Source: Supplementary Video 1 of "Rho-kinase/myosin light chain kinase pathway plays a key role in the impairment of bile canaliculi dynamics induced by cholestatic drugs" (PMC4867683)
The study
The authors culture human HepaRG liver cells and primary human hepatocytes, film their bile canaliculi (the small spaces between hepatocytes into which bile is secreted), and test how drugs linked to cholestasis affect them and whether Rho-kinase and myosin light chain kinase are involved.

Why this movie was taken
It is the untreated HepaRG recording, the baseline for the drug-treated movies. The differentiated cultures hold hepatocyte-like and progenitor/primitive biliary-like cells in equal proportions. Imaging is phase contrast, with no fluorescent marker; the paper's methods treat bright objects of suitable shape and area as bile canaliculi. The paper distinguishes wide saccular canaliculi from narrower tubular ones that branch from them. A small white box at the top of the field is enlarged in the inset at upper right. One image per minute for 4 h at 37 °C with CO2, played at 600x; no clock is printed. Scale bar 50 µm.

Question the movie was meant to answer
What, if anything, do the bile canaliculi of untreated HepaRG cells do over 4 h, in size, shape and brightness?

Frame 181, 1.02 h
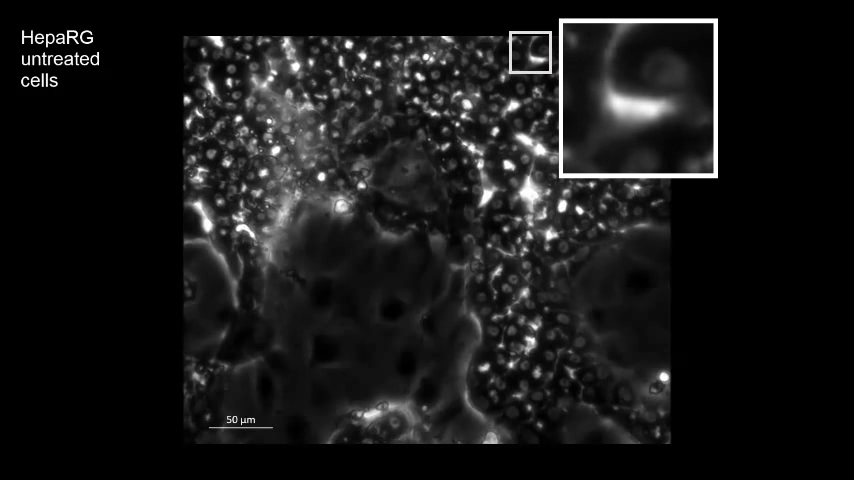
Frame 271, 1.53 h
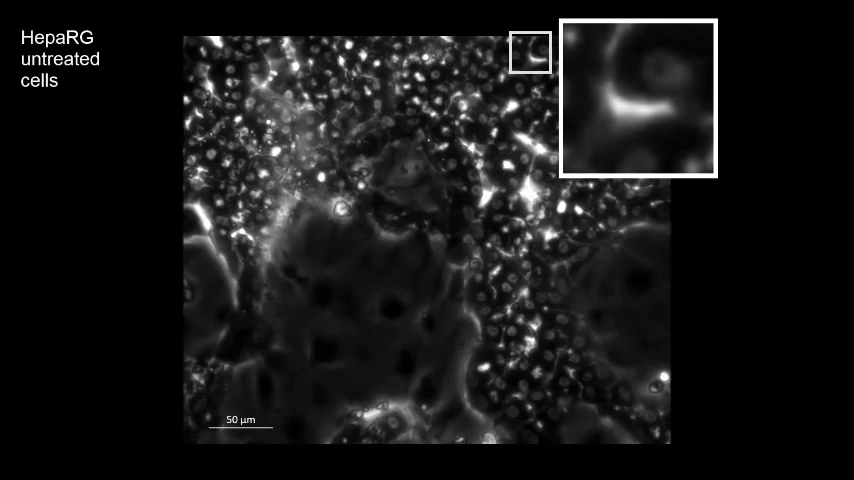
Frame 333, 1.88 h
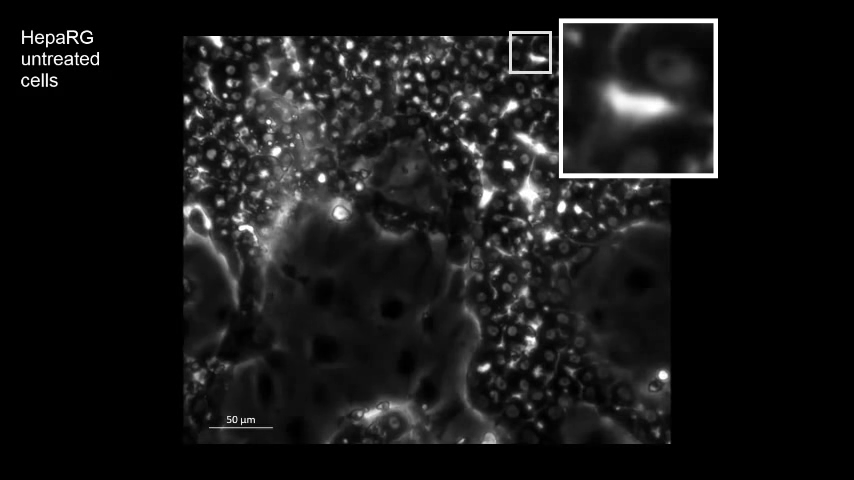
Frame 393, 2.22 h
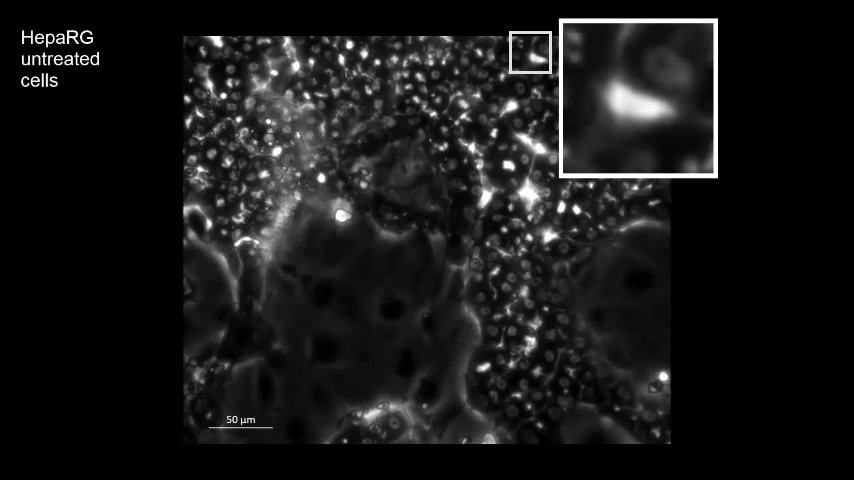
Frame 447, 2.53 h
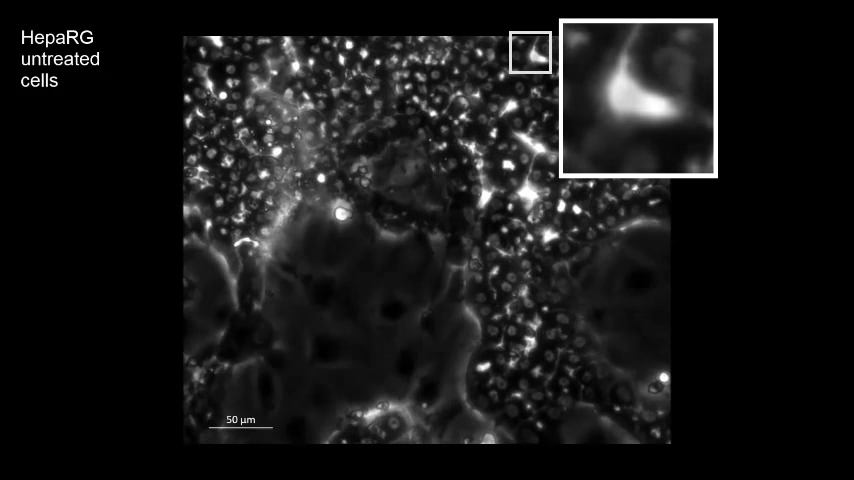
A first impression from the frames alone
Thin tubular links between large saccular lumens become progressively clearer, as if a canalicular network were assembling or opening. Seen: a thread from the star is short or faint at the start, is clearer after about 1 h, and joins the bar-like lumen as a continuous line by about 2.2-2.5 h, remaining to 4.00 h. From about 3.1-3.3 h the triangular lumen also shows clearer thin lines, one curving toward the star and one running along a cell border toward another lumen. The star itself ends only slightly smaller. Established: saccular canaliculi can have tubular branches. Inference: existing tubules may be opening, or lumens may be joining. New outlets could explain why the star stays steady and slightly shrinks while others dilate. Slow local changes in height or cell borders separating could look similar.

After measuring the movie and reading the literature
A pre-existing bile thread sharpens; no network assembles
One thin bright thread between two large bile spaces in untreated liver cells is there almost from the start, sharpens and then fades, and across 408 neighbouring pairs of bile spaces the number of visible links shows no consistent rise, so the movie does not show a network assembling.

Hepatocytes secrete bile into small shared spaces; in HepaRG cultures some are wide sacs and others narrow tubes. The first reader saw thin lines between three large sacs (a star, a bar, a triangle) become clearer and suggested a network assembling or opening.

What cannot be tested comes first. Phase contrast has no tracer, so no line here is shown to carry fluid, and without a z-stack a height change cannot be told from a real change in width. My own earlier reading, that the star's tip withdrew and exposed the thread, failed: the thread narrows by a third between f13 and f293 while the star's area and tip do not move.

One of the three lines behaves as described, in part. The star-bar thread narrows from 4.2 to 2.8 pixels, and its end near the bar doubles in contrast. But it is visible by f5-15, after the blocky opening frames, and it does not stay clear: its weakest point ends near 60, below the 74-80 at the start. The triangle's line toward the star brightens but leaves a dark gap with only a trace of contrast at the end, and its upward line was continuous from the beginning, dipped and recovered. The star shrinks by 16-26%, more than slightly. Late on, a bead grows on the thread while the rest dims.

Assembly should add links. Across 408 pairs of neighbouring sacs the median change is zero and there is no consistent rise, although gains equal or slightly exceed losses at every threshold. Of the two other untreated movies, one is balanced and one rises slightly; both drug movies change strongly by the same measure, so it can detect change.

The claim I keep is narrow: one existing thread changes width and contrast for a time. Whether it is a tube is inferred. Its narrowing may be a local height change, since its contrast rises as its width falls, or a true narrowing; neighbouring thread-free regions sharpen by only 1-2%. A brief opening near the bar is possible. I could not test for the paper's 20-30 minute rhythm, because my measure did not pick it up in the paper's own inset example either.

The chlorpromazine movie shows the same field and best matches the end of this one; the thread's saddle falls there by f41.

The source paper already reports tubular branches and reads brightness at a sac-tube junction as opening and closing, plotting one canaliculus. Figures 2 to 10 do not follow these sacs. The network interpretation is not supported.

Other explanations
(1) Local height or focus change (0.45). For: amplitude rises as width falls, as refocusing does (53 to 70, f13-f253), about 6% more fine detail locally, one of three neighbouring regions covaries with width in the first half (Spearman -0.60; others -0.04, -0.46); similar width changes are common, 15-28% of other ridges narrow by 0.8 px or more (noisy fits). Against: thread-free regions sharpen only 1-2% while the thread narrows by a third.
(2) True narrowing of a tubule (0.35). For: amplitude x width falls about 30% by f293 (225 to 160). Against: no lumen marker.
(3) Transient opening near the bar (0.2, may coexist). For: bar-end contrast doubles, then falls. Against: the width narrows. No evidence of a 20-30 min rhythm: 18-35 min power share 0.18, but the paper's own inset neck gave 0.11 by my measure, so this test failed its positive control and cannot exclude a rhythm.
(4) Network assembly or joining (0.05). Against: thread there from the start, triangle-star gap persists, 408 pairs with no consistent rise. The slight excess of gains over losses keeps it above zero.
(5) New outlets drain the star (0.05). Star shrinks from about f330, after the thread sharpened, in the right order, but one case, and the shrinkage continues while the thread dims.
(6) Unmasking by star withdrawal: rejected for the sharpening.

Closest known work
Nearest: PMC4867683 (opened, source). Same movie and cells; saccules with tubular branches whose connection brightness rises and falls, read as opening and closing. Differs: one inset canaliculus, junction with one sac. Left as new: only a description of one thread between two sacs that sharpens, dims and forms a bead.
PMC8272035 (opened, passages): untreated HepaRG canaliculi gradually and repeatedly constrict and dilate; no link dynamics in the passages read.
PMC4743477 (opened): summarises Reif et al. 2015, repeated swelling and collapse in mouse hepatocytes for about 30 h, then narrower, steadier canaliculi.
PMC9930133 (opened, passages): bulkheads crossing canalicular lumina, less frequent as the network becomes connected in mouse development.
PMC11607689 (abstract opening only): anisotropic lumen growth forms canalicular networks.

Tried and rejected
Unmasking by star withdrawal: rejected for the sharpening, wrong timing. Whole-field assembly: no consistent rise in 408 pairs. Ridge-pixel counts: +4% around the star, other regions -7% to +14%. Drift: under 1 px. Global refocus: not seen. Rhythm of the thread: inconclusive, because the measure failed on the inset neck, although the neck's own brightening from about 58 to 198 was seen. Continuous triangle-star bridge: rejected. Ridge-width comparison: thread not exceptional, but only 1-4 thread points passed the filter.

